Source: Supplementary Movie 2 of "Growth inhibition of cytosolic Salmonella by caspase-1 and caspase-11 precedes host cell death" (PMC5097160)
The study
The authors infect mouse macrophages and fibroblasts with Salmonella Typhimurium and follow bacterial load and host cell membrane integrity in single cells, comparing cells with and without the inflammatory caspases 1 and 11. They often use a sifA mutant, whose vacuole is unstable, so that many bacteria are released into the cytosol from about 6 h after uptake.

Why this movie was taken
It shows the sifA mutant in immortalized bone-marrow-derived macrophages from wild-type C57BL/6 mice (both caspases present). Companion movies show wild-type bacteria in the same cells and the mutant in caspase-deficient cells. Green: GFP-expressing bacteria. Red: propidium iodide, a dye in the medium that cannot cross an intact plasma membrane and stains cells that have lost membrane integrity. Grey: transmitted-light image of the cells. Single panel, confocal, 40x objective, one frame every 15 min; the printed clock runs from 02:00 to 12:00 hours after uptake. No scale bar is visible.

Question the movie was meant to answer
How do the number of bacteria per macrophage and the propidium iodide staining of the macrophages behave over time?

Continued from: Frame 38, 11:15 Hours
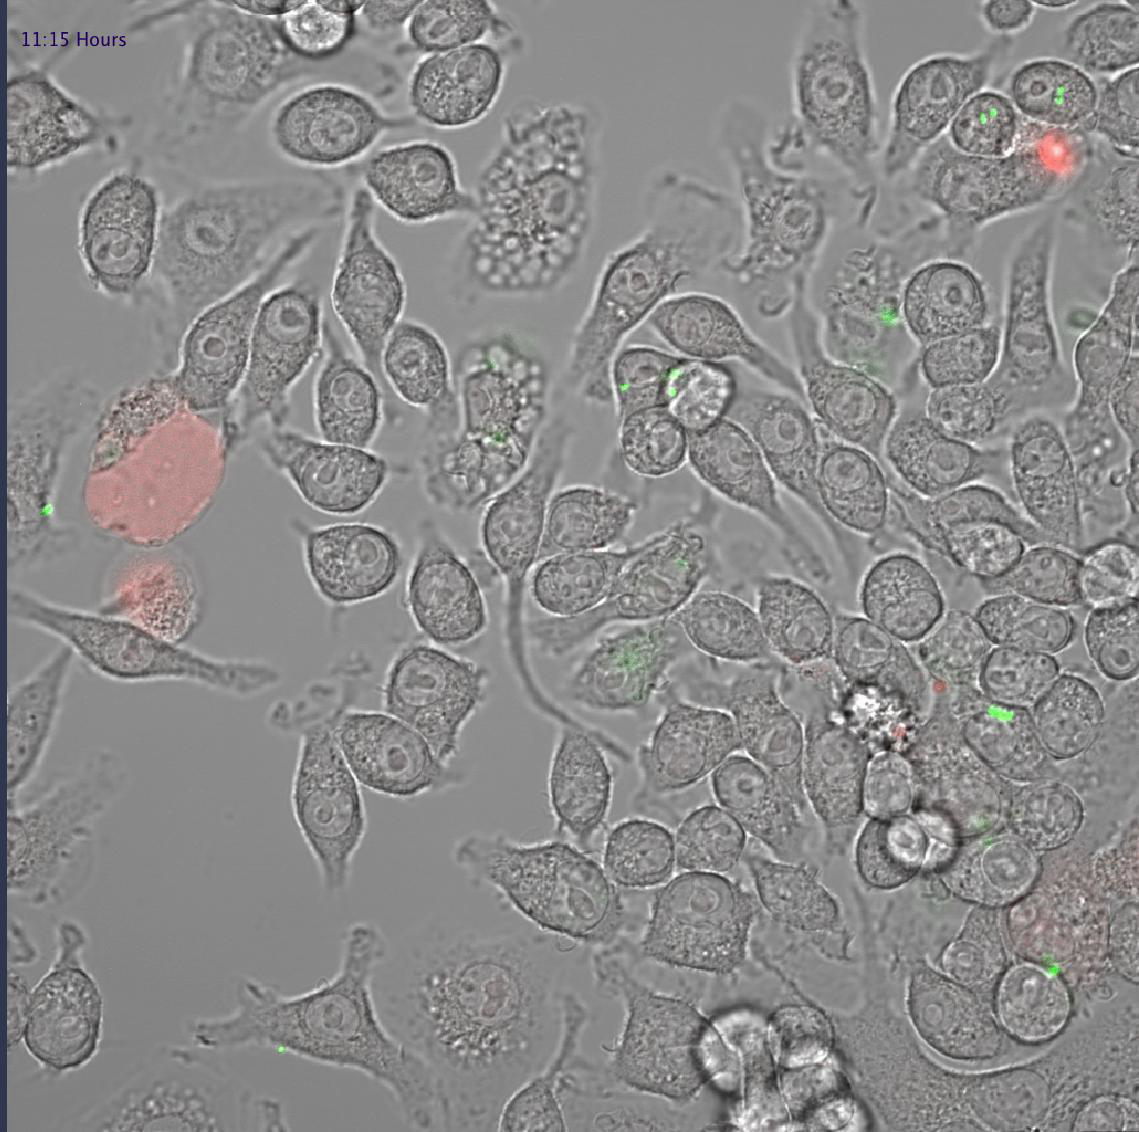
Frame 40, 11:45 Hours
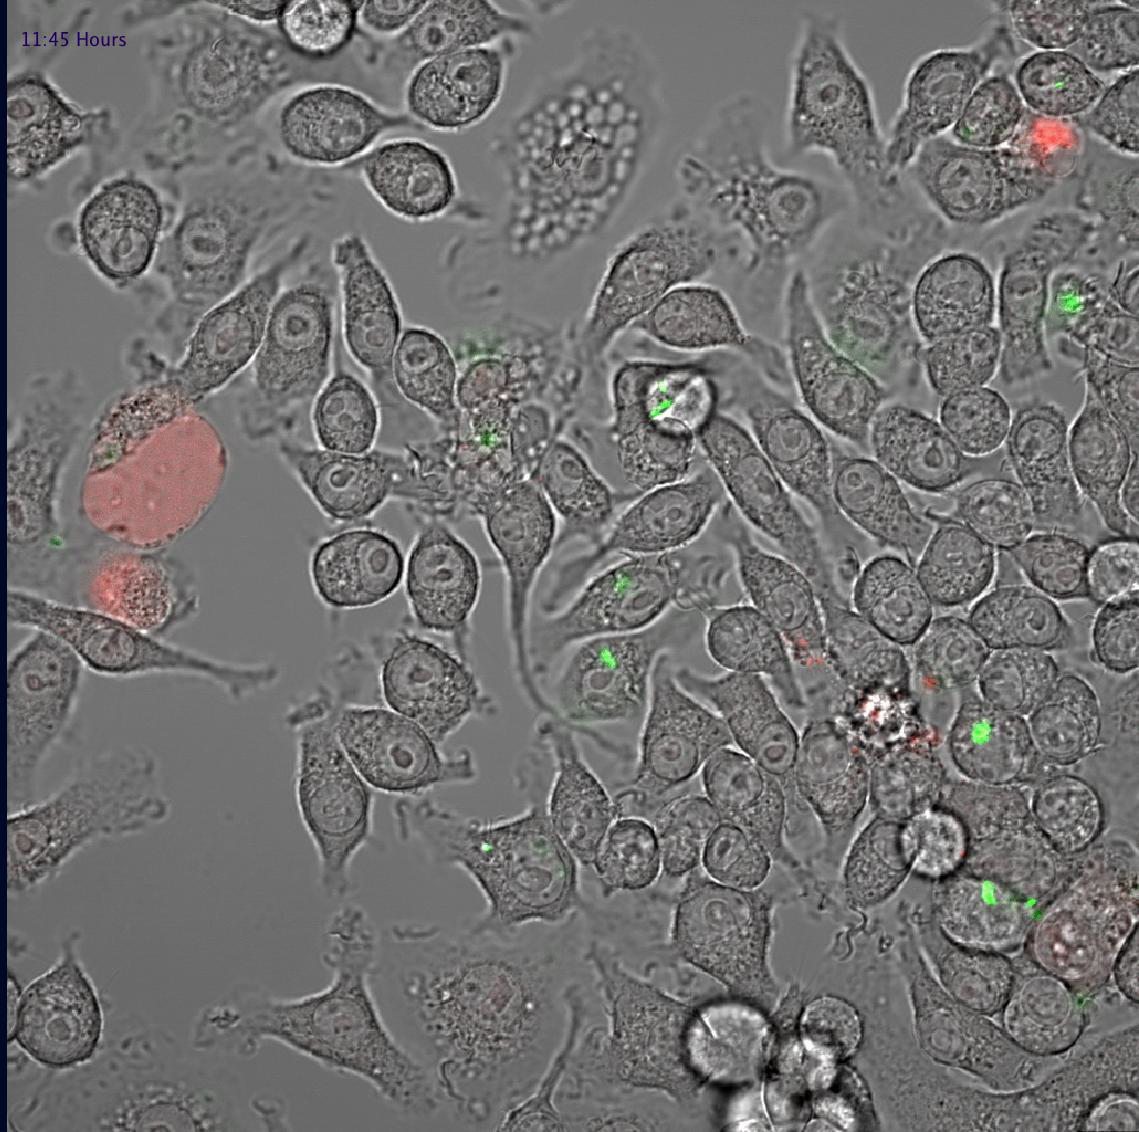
The dead cells change most in this half hour, while every clearly infected host still excludes propidium iodide. The ballooned corpse, dim since it was pushed aside, shows at 11:30 a smooth, dye-filled bulge beside its granular cytoplasm. This resembles the swollen nucleus of the flattened corpse, so late nuclear loosening may be common after lysis here, although a turn into focus contributes. The body that blebbed at 08:30 acquires more dye-positive fragments at 11:30 and 11:45, strengthening the case for secondary necrosis.

The right-edge macrophage contracts, and the weak dye in its nucleus looks sharper at 11:45, with brighter patches inside. Its intensity is no higher than at 11:00, so this is a slow or arrested leak rather than sudden lysis, far weaker than in the lysed cells. GFP lies at its border with an infected, dye-free neighbour, so I cannot link the leak to bacteria inside it.

The lower multi-focus daughter's haze resolves into several clusters at 11:30, then mainly one, confirming that its earlier loss was defocus. In the lower-right group, the rod-like cluster splits in two, then regathers into a larger compact patch; limited replication is possible. A bright cluster near the right edge probably arrives with a moving host.

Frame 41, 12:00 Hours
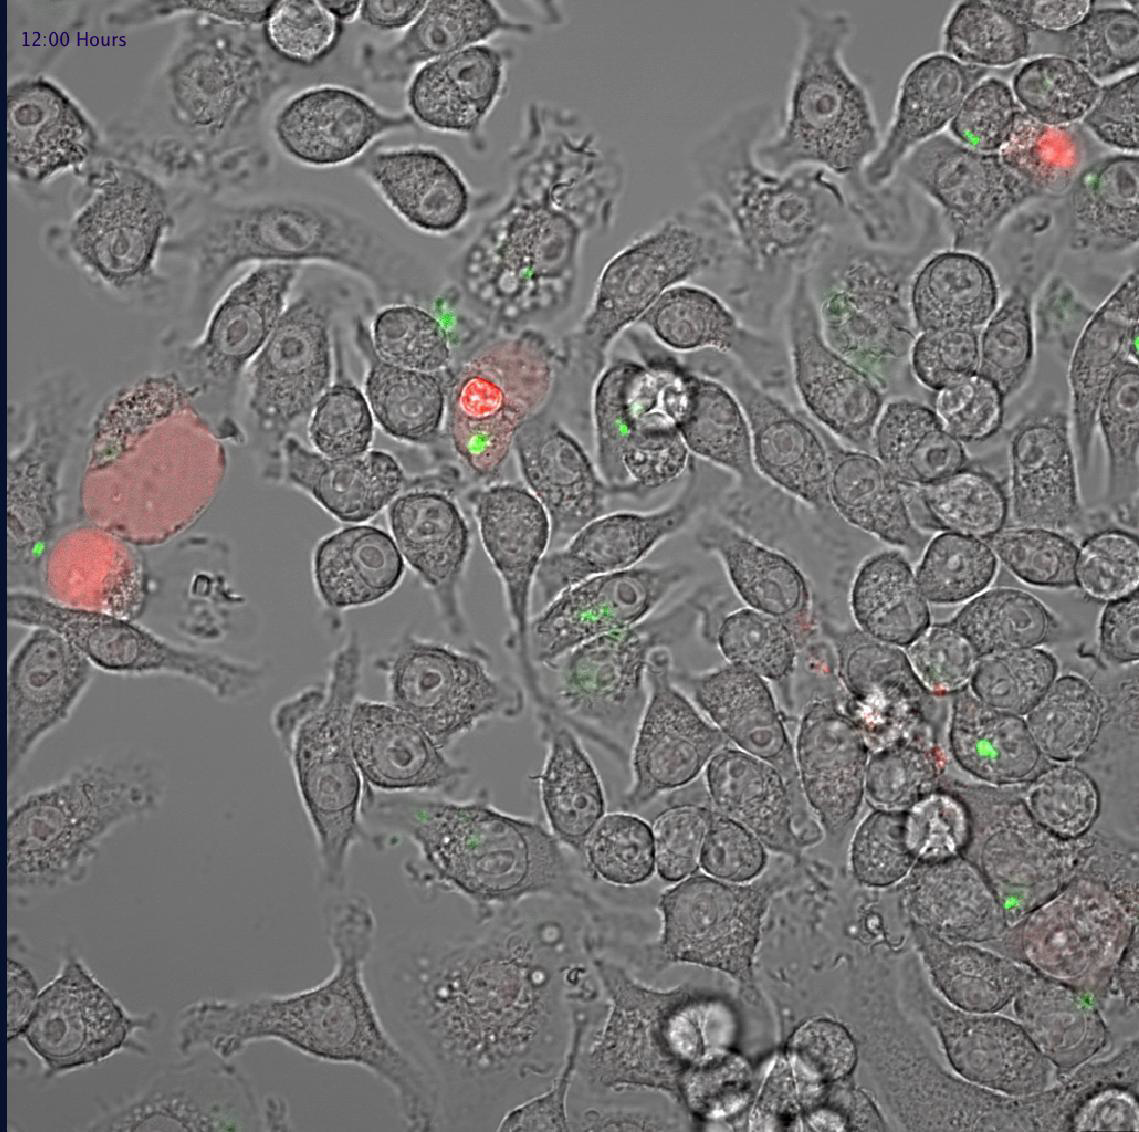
A visibly infected macrophage has now clearly lost membrane integrity, the first time I can link the two closely. At 11:45 the vacuole-rich host in the left-centre group, the daughter that kept visible bacteria after the 04:30 division, still held its vacuoles and showed almost no dye. By 12:00 propidium iodide marks its nucleus intensely and fills its cytoplasm and a smooth swelling on one side, its vacuoles are no longer recognisable, and a compact GFP cluster is still inside. Abrupt permeabilisation with ballooning fits pyroptosis triggered by cytosolic bacteria, but other lytic deaths remain possible. GFP persistence means lysis has not visibly destroyed the bacteria. A sharp GFP patch beside nearby cells may have escaped, or belong to a thin process that was blurred at 11:45.

Its vacuolated sister above contracts, excludes the dye and shows a GFP focus, probably brought into view. The right-edge cell stays weakly stained, consistent with slow leakage. The ballooned corpse's dye-filled bulge is now a smooth, round body, in line with nuclear swelling.

Across the movie, visible loads fluctuate without runaway growth and most hosts stay intact, so restriction without lysis is plausible, but late host death also contributes. This movie alone cannot assign either to caspases.

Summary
Salmonella lacking SifA has an unstable vacuole, so bacteria gradually reach the macrophage cytosol. From other work, caspases 1 and 11 can detect them there and open gasdermin pores, after which propidium iodide enters and stains nucleic acids. Macrophages began with one or a few GFP foci, and two cells were already permeable at 02:00. A third, without visible bacteria, rounded and ballooned before filling with dye at 04:00. Dye that came and went among the upper-right cells from 04:30 was probably an early corpse moving through the section, not new deaths. Some hosts later carried small clusters of bacteria, compatible with limited replication, but foci repeatedly came and went as cells moved through the optical section. Infected and bystander cells kept crawling and dividing through the expected escape time near 6 h. From about 08:30 a macrophage blebbed and condensed without dye, probably by apoptosis, and its remnants took up dye from 11:15. A right-edge cell stained weakly for hours, and a visibly infected, vacuolated macrophage lost membrane integrity between 11:45 and 12:00, which fits pyroptosis. GFP cannot show whether bacteria were vacuolar or cytosolic.

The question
Yes, at the level of this field. Macrophages kept low, uneven numbers of visible bacteria, with modest clusters in some but no host filling up (compare 02:00, 06:30, 09:00 and 12:00): GFP-positive area rose only about 1.4-fold from the first three hours to the last two. Most excluded propidium iodide throughout. Clear permeabilisation was sporadic: two cells by 02:00, one at 04:00 and an infected host at 12:00, plus one weak, unresolved leak at the right edge. There was no synchronous wave after 6 h, and only the 12:00 death closely links lysis to bacteria inside the cell.

The companion movies make this informative. By the same measure the mutant's GFP area rose about 5-fold without caspase-11 and about 60-fold without both caspases, where hosts filled with bacteria and about a dozen dye-positive bodies were present by 11:00. The comparison suggests that caspases 1 and 11 hold bacterial numbers down while most hosts stay intact, so lysis of the host is not the only route. These are single fields with different starting infections, and thin sections, movement and division prevent reliable counts per cell.

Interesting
First, the flattened corpse's nucleus, compact at 05:00, began to swell near 06:00 and covered about four times the area by 09:00, while its dye per area roughly halved. This steady change fits chromatin loosening and nuclear swelling after lysis; the ballooned corpse showed a similar smooth body from 11:30. I am moderately confident, since a dye-filled membrane bleb could look similar. A histone reporter with a nuclear-envelope marker would distinguish them.

Second, infected macrophages divided. One near 08:15 passed bacteria to both daughters; others, near 04:15 to 04:30 and 07:00, left visible bacteria in only one. I am fairly sure of the divisions. Division could lower bacterial load per cell and mask replication; lineage tracking with full-depth stacks and a bacterial growth-dilution reporter would measure this.

Third, the two strikingly vacuolated macrophages are sisters from the 04:30 division of an infected, vacuole-rich host, joined by a thin bridge until 05:30. The one with bacteria lysed by 12:00, while the other, without visible GFP until late, excluded dye. A shared origin may explain the shared vacuoles, and the pair is a natural comparison suggesting that bacterial load, not vacuolation, predisposes to death; one pair makes this speculative. Vacuolated cells also occur in the caspase-deficient companions, some without visible bacteria, so vacuolation needs neither both caspases nor visible infection. It could reflect macropinocytosis or disturbed endolysosomal traffic. Fluorescent dextran, LAMP1 imaging and tracking many sister pairs would test these ideas.

